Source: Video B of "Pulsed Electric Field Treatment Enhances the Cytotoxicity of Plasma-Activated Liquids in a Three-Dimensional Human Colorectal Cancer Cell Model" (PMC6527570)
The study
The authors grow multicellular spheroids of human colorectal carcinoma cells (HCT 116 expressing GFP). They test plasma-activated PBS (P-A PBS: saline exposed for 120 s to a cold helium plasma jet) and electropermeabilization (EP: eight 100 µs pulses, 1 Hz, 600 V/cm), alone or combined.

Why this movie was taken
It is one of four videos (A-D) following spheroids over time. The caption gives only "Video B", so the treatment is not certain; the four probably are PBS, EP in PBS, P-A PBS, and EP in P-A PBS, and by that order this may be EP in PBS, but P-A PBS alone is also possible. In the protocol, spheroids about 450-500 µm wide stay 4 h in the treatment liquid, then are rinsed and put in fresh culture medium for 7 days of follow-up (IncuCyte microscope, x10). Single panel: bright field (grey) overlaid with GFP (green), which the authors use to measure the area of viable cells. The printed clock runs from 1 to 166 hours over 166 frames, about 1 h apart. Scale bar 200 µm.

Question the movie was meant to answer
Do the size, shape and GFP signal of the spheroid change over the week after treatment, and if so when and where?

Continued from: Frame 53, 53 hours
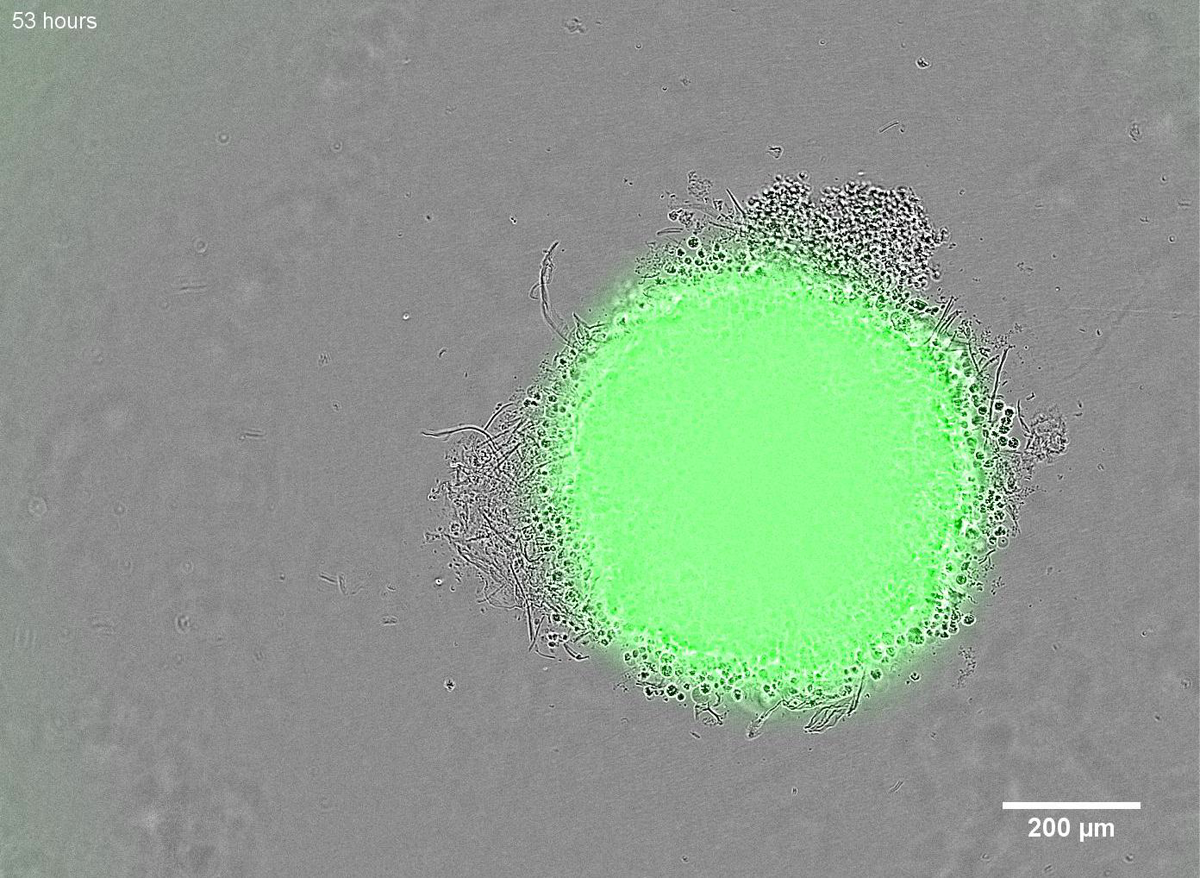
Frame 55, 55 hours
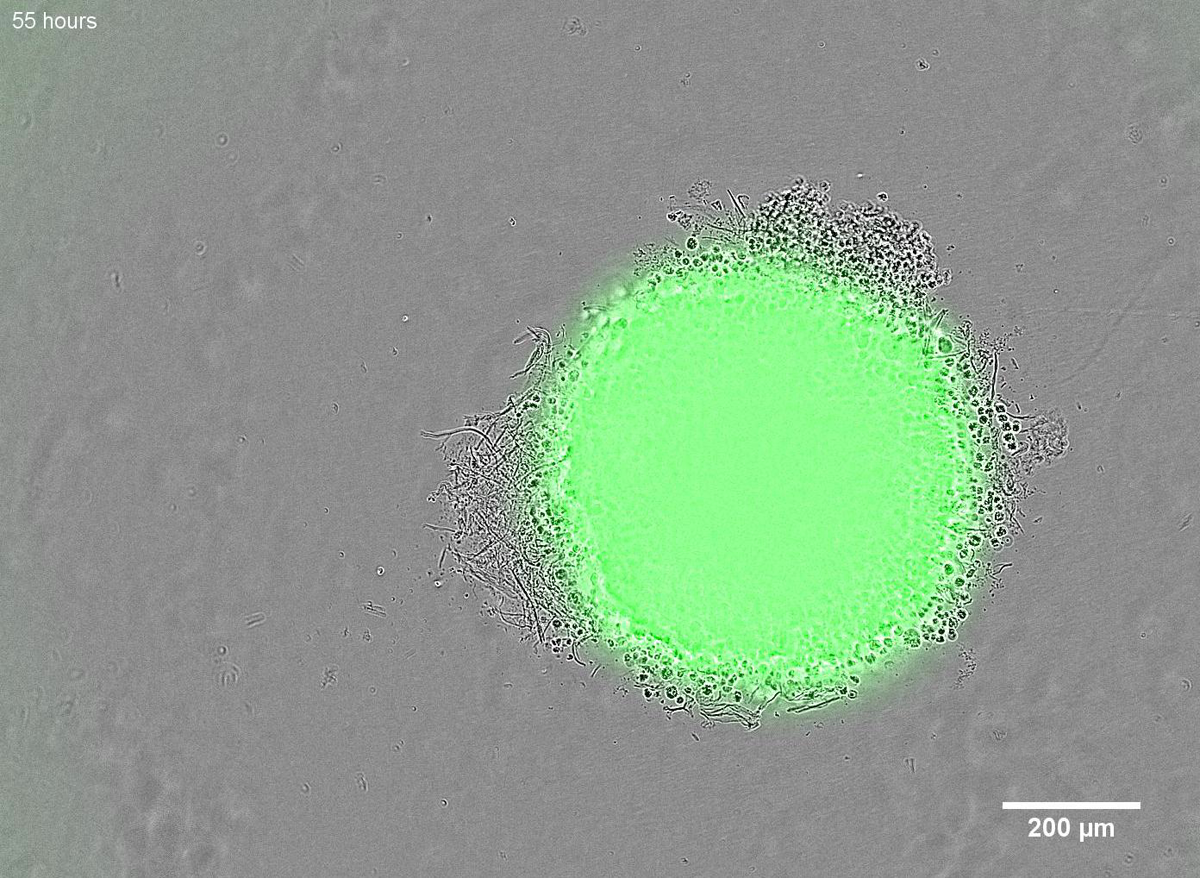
The living spheroid remains in steady state: its GFP-bearing body is still about 640 by 650 µm, with no new loss of signal or release of cells. At 54 hours the rim looks smoother because of a focal change, and by 55 hours its rounded cells look as coarse as before, so the surface has not tightened and loosened again.

The dead-cell clump is less fixed than I suggested at 53 hours. Between 54 and 55 hours one of its two lobes slumps toward the body by roughly 40 µm, while its base stays in place and remains nearly without GFP. Living cells need not be driving this; dead cells held by weak, sticky contacts probably shifted under liquid flow or settled, though focus may exaggerate it.

At 54 hours the spheroid shifts together with the floor marks and then returns with them. That is a stage offset, and it supports a body settled on the floor, without proving active attachment.

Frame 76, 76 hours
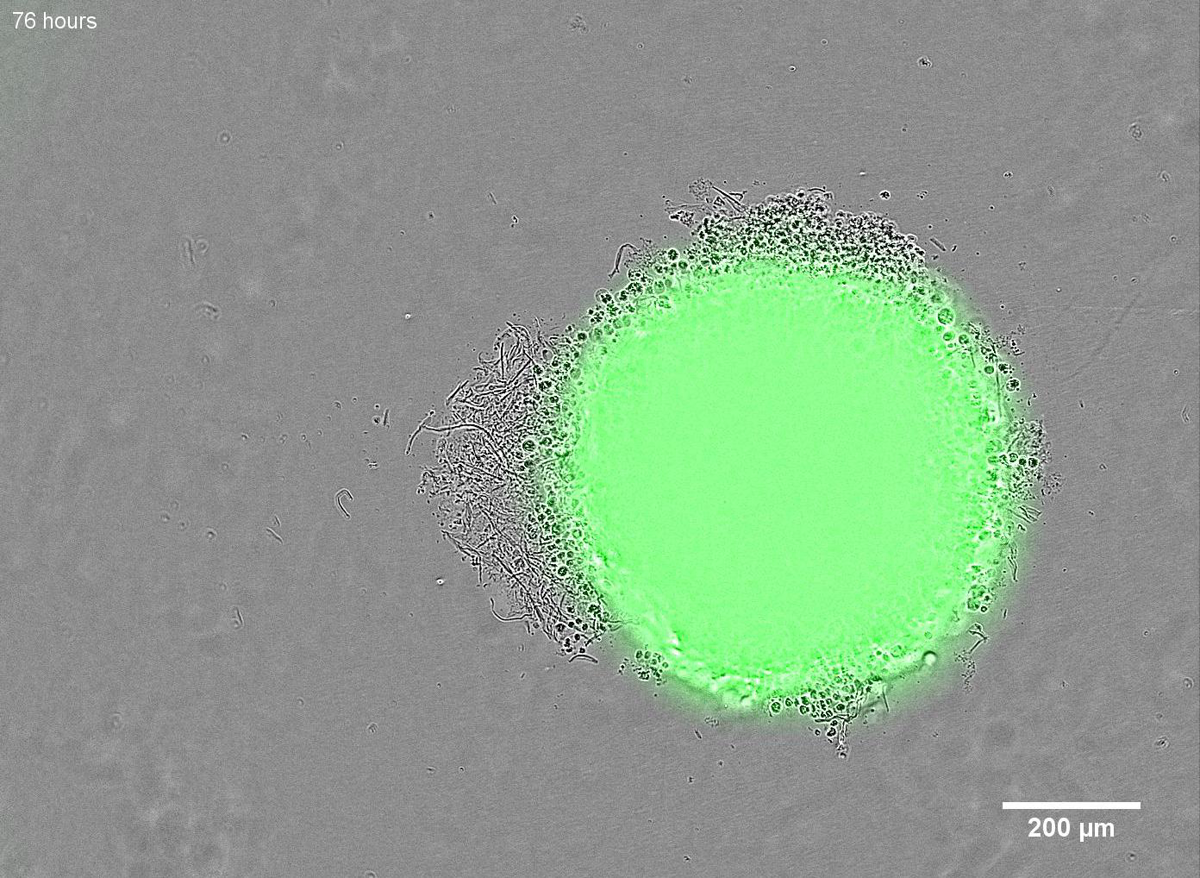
The spheroid is growing only slowly, while its surface changes from place to place. The GFP-bearing body goes from about 640 by 650 µm to roughly 670 by 660 µm in 21 hours. Its edge advances about 50 µm on the flank away from the fibres but draws back about 15 µm on the fibre side, so part of this is a small slide or roll and only part is growth. Overall it adds about a tenth in volume over roughly one HCT 116 doubling time, so divisions in the outer layer are probably mostly balanced by arrest or death. Slight flattening could look the same.

From about 69 hours, much of the rim opposite the dead-cell clump becomes smooth and GFP-bearing, with a small knot of rounded cells left on it, while rounded, GFP-poor cells stand out on the fibre side. This lasts for hours, so it is not flicker; local resealing could explain it, but so could the roll or tilted focus.

The clump slowly flattens, probably as dead cells shrink and settle, with no sign of a second shedding wave.

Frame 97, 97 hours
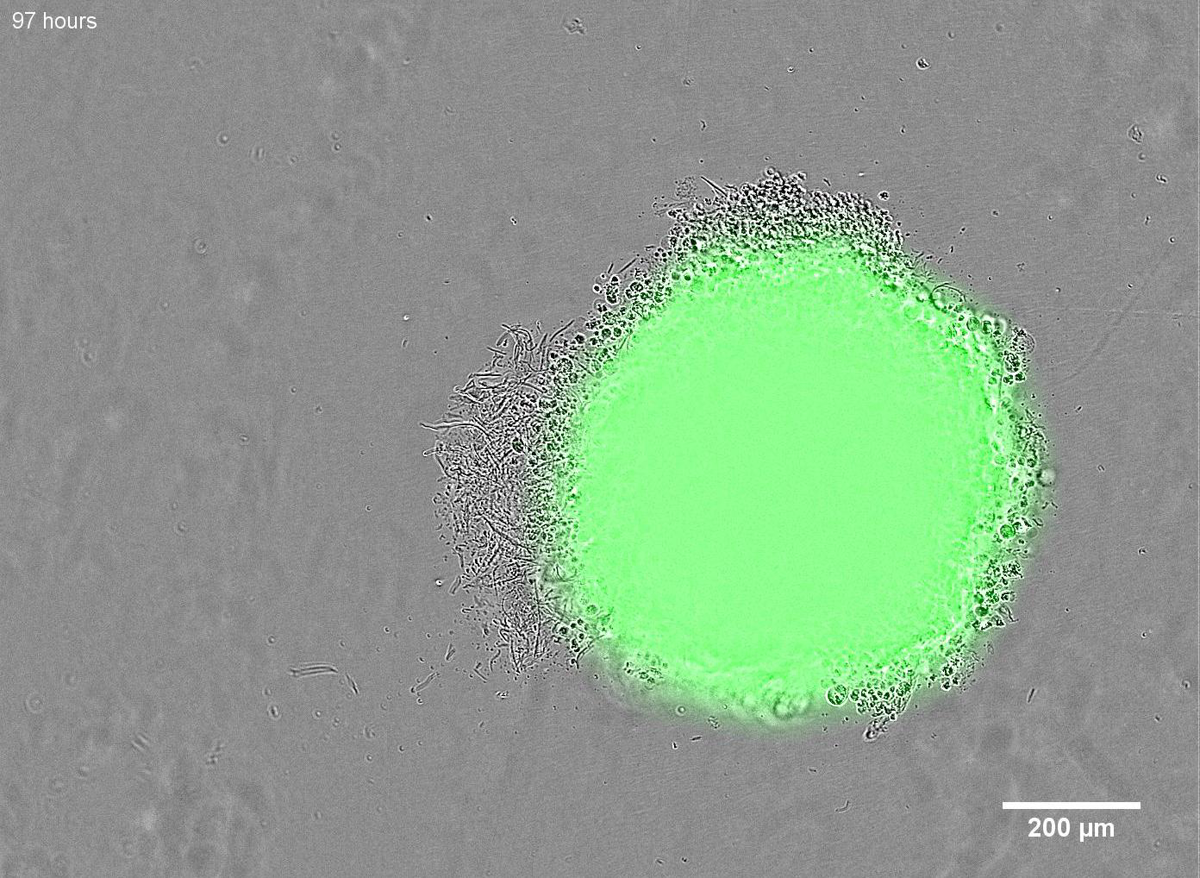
The spheroid keeps enlarging slowly while its living body rocks on debris that stays put. The GFP-bearing body grows from about 670 by 660 µm to roughly 700 by 710 µm, but it becomes less round, and its GFP area rises only about 6%, or roughly a tenth in volume. Outer-layer division probably still only modestly exceeds death and arrest, although slumping or turning could contribute.

Between 82 and 83 hours the body jumps about 30 µm away from the fibres, which barely move; by 90 hours it has returned and partly overlaps a small cell cluster that had stood free. At 90 hours it also dips about 30 µm away from the clump and comes back within the hour. Such quick, reversed steps against a still floor are passive rocking of a loosely held body. The rim away from the fibres turns smooth and GFP-bearing during the shift, then coarse and rounded again. That reversal weakens my resealing idea at 76 hours and favours a small roll or change of focal plane.

The dead-cell clump no longer flattens: it narrows and moves outward slightly as GFP-bearing tissue reaches its base, so the expanding body probably pushes it. Nothing indicates renewed mass shedding.

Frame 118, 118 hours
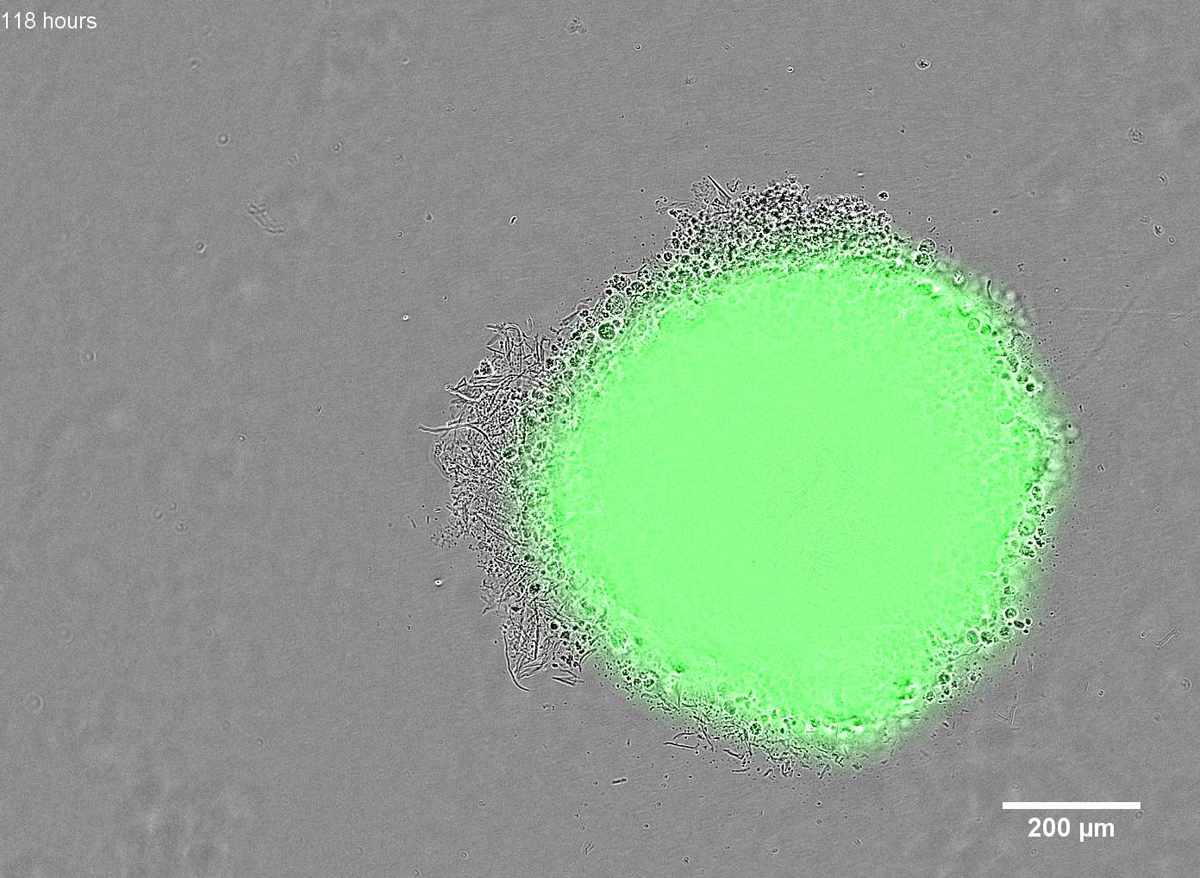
The GFP-bearing body keeps enlarging, from about 700 by 710 µm to roughly 780 by 760 µm. Its GFP area rises steadily by about 11%, or 17% in volume if it stays near-spherical, which fits continued net division in the outer layer. The body still rocks: between 97 and 100 hours it shifts 20-30 µm away from the dead-cell clump, back, and away again within single hours, then recovers part of that distance by 118 hours. Slumping or rolling therefore accounts for some of the quick changes in outline, while the smooth rise in area does not need it.

Living tissue advances toward the fibres and on the two flanks away from the clump. There the small clusters of GFP-poor cells shrink to scattered cells, probably overgrown, dispersed or turned out of view. On the fibre side a few granular round bodies reach about 30 µm by 109 hours, twice the width of their neighbours. The clump itself stays put and is slightly lower, which weakens my claim that the expanding body pushes it outward. Shedding does not resume. Spheroids this large often starve centrally, but saturated GFP cannot show it.

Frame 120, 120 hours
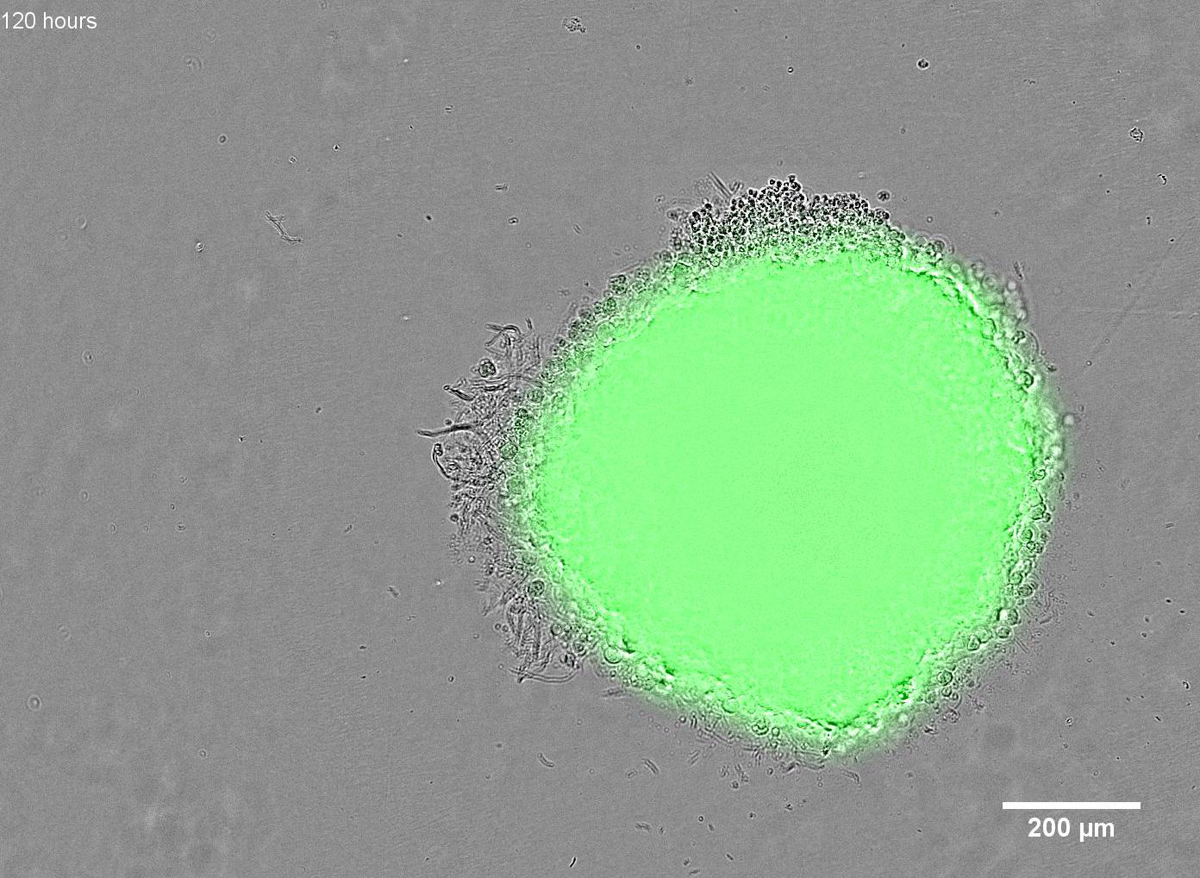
The living spheroid is in steady state over these two hours: its GFP-bearing body remains about 780 by 760 µm within measurement error, and neither a new group of cells nor a patch of GFP is lost. So short an interval cannot distinguish slow net division in the outer layer from division balanced by death. The rim looks coarse through 119 hours, then smoother and more GFP-filled at 120 hours. Contrast changes around nearly the whole edge and in the debris at once, so focus explains this better than injured cells resealing.

At this focus, the dead-cell clump resolves into many separate round bodies that remain nearly without GFP, so many of its cells have probably kept a cell-like form instead of breaking down completely. This culture has no added macrophages to clear them, which may help explain why they persist. Loose fibres drift while the body and clump stay in place, still consistent with a settled spheroid.

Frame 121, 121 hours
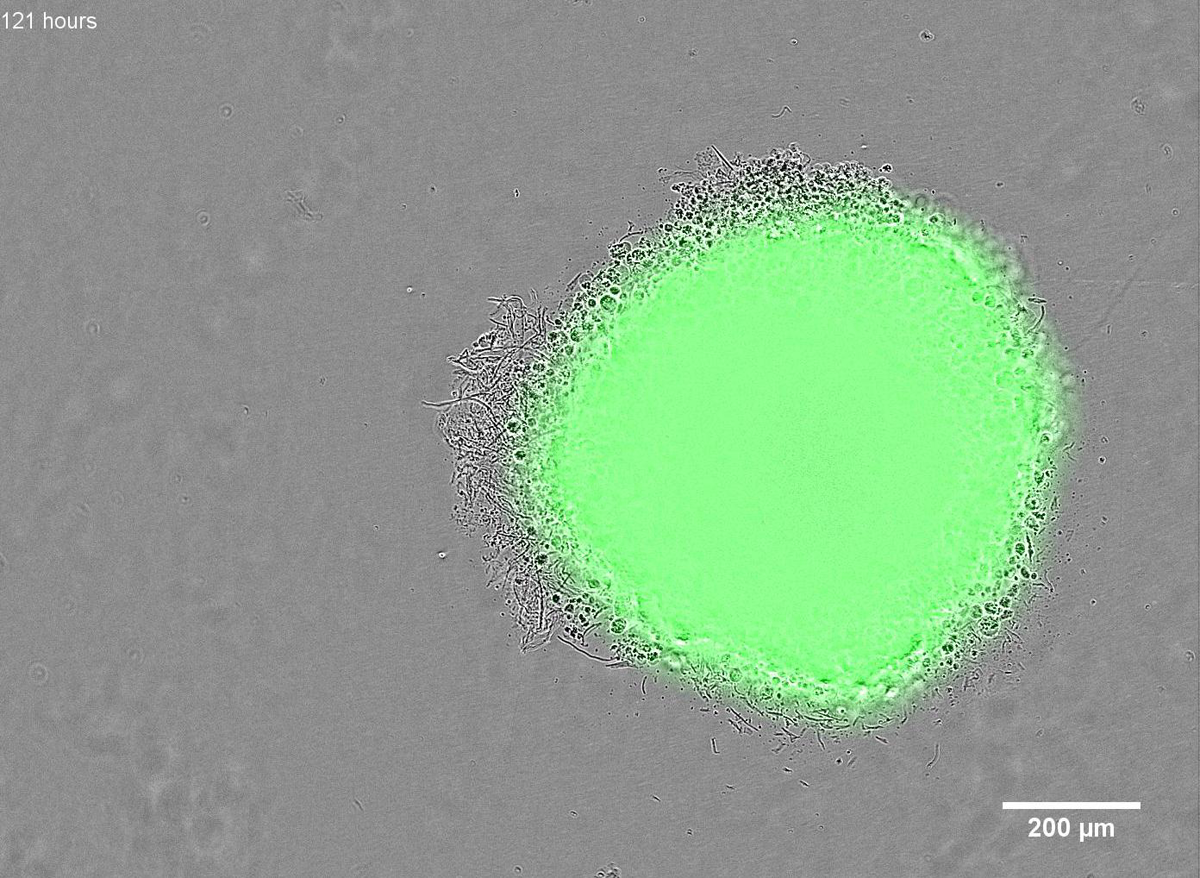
The living spheroid shows no measurable change in this hour. Its GFP-bearing body stays at about 780 by 760 µm, with no release of cells and no patch of lost signal. The body, dead-cell clump, fibres and floor marks all shift together by roughly 40 µm, so this is a stage offset and the tissue has not rolled or migrated.

A different focal plane makes the rim more legible. Separate round cells of mixed size, many with dark, granular contents and little GFP, line the fibre side and the flank opposite the clump. They are probably injured or dying surface cells that stayed attached, although thin tissue would also look dim. Sharper focus can reveal such cells in an hour; a sudden wave of death is less likely.

The clump now looks like a mixture of round bodies and smaller grains, so I was too confident at 120 hours that many of its dead cells had stayed whole; fragmentation is also plausible.

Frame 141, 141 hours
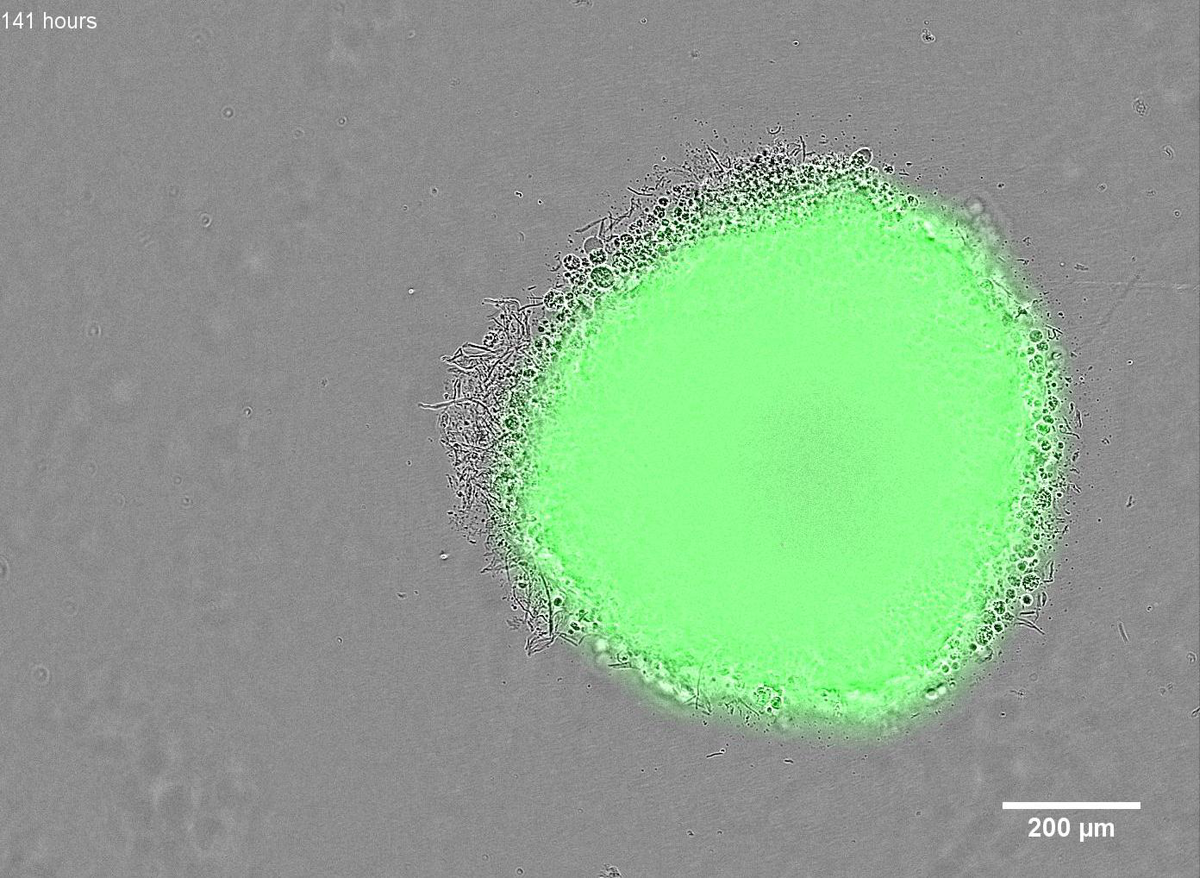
The living spheroid keeps enlarging slowly, while a dim patch of uncertain cause spreads near its centre. The GFP-bearing body goes from about 780 by 760 µm to roughly 810 by 800 µm, mainly by advancing toward the fibres, which stay put, and toward the base of the dead-cell clump. Division in the outer layer probably slightly outpaces losses, though settling could contribute.

The dim, grainy patch, barely detectable at 121 hours, is about 170 µm across by 128 hours and over 200 µm by 141 hours, persisting through focal changes. Cells there lie more than 300 µm from the edge, beyond the 150-200 µm oxygen typically reaches in spheroids, so they may be hypoxic or dying; GFP also needs oxygen to mature. But the still larger spheroid of Video A, probably the PBS control, shows no such patch. Dead cells gathered beneath this one, or thicker tissue blocking light, could look the same, so it does not prove necrosis.

On the fibre side, the granular round bodies, up to about 35 µm wide, stand out more clearly from 128 hours. They are probably swollen or giant cells, or tight groups. The clump spreads thinner along the rim, without a new shedding wave.

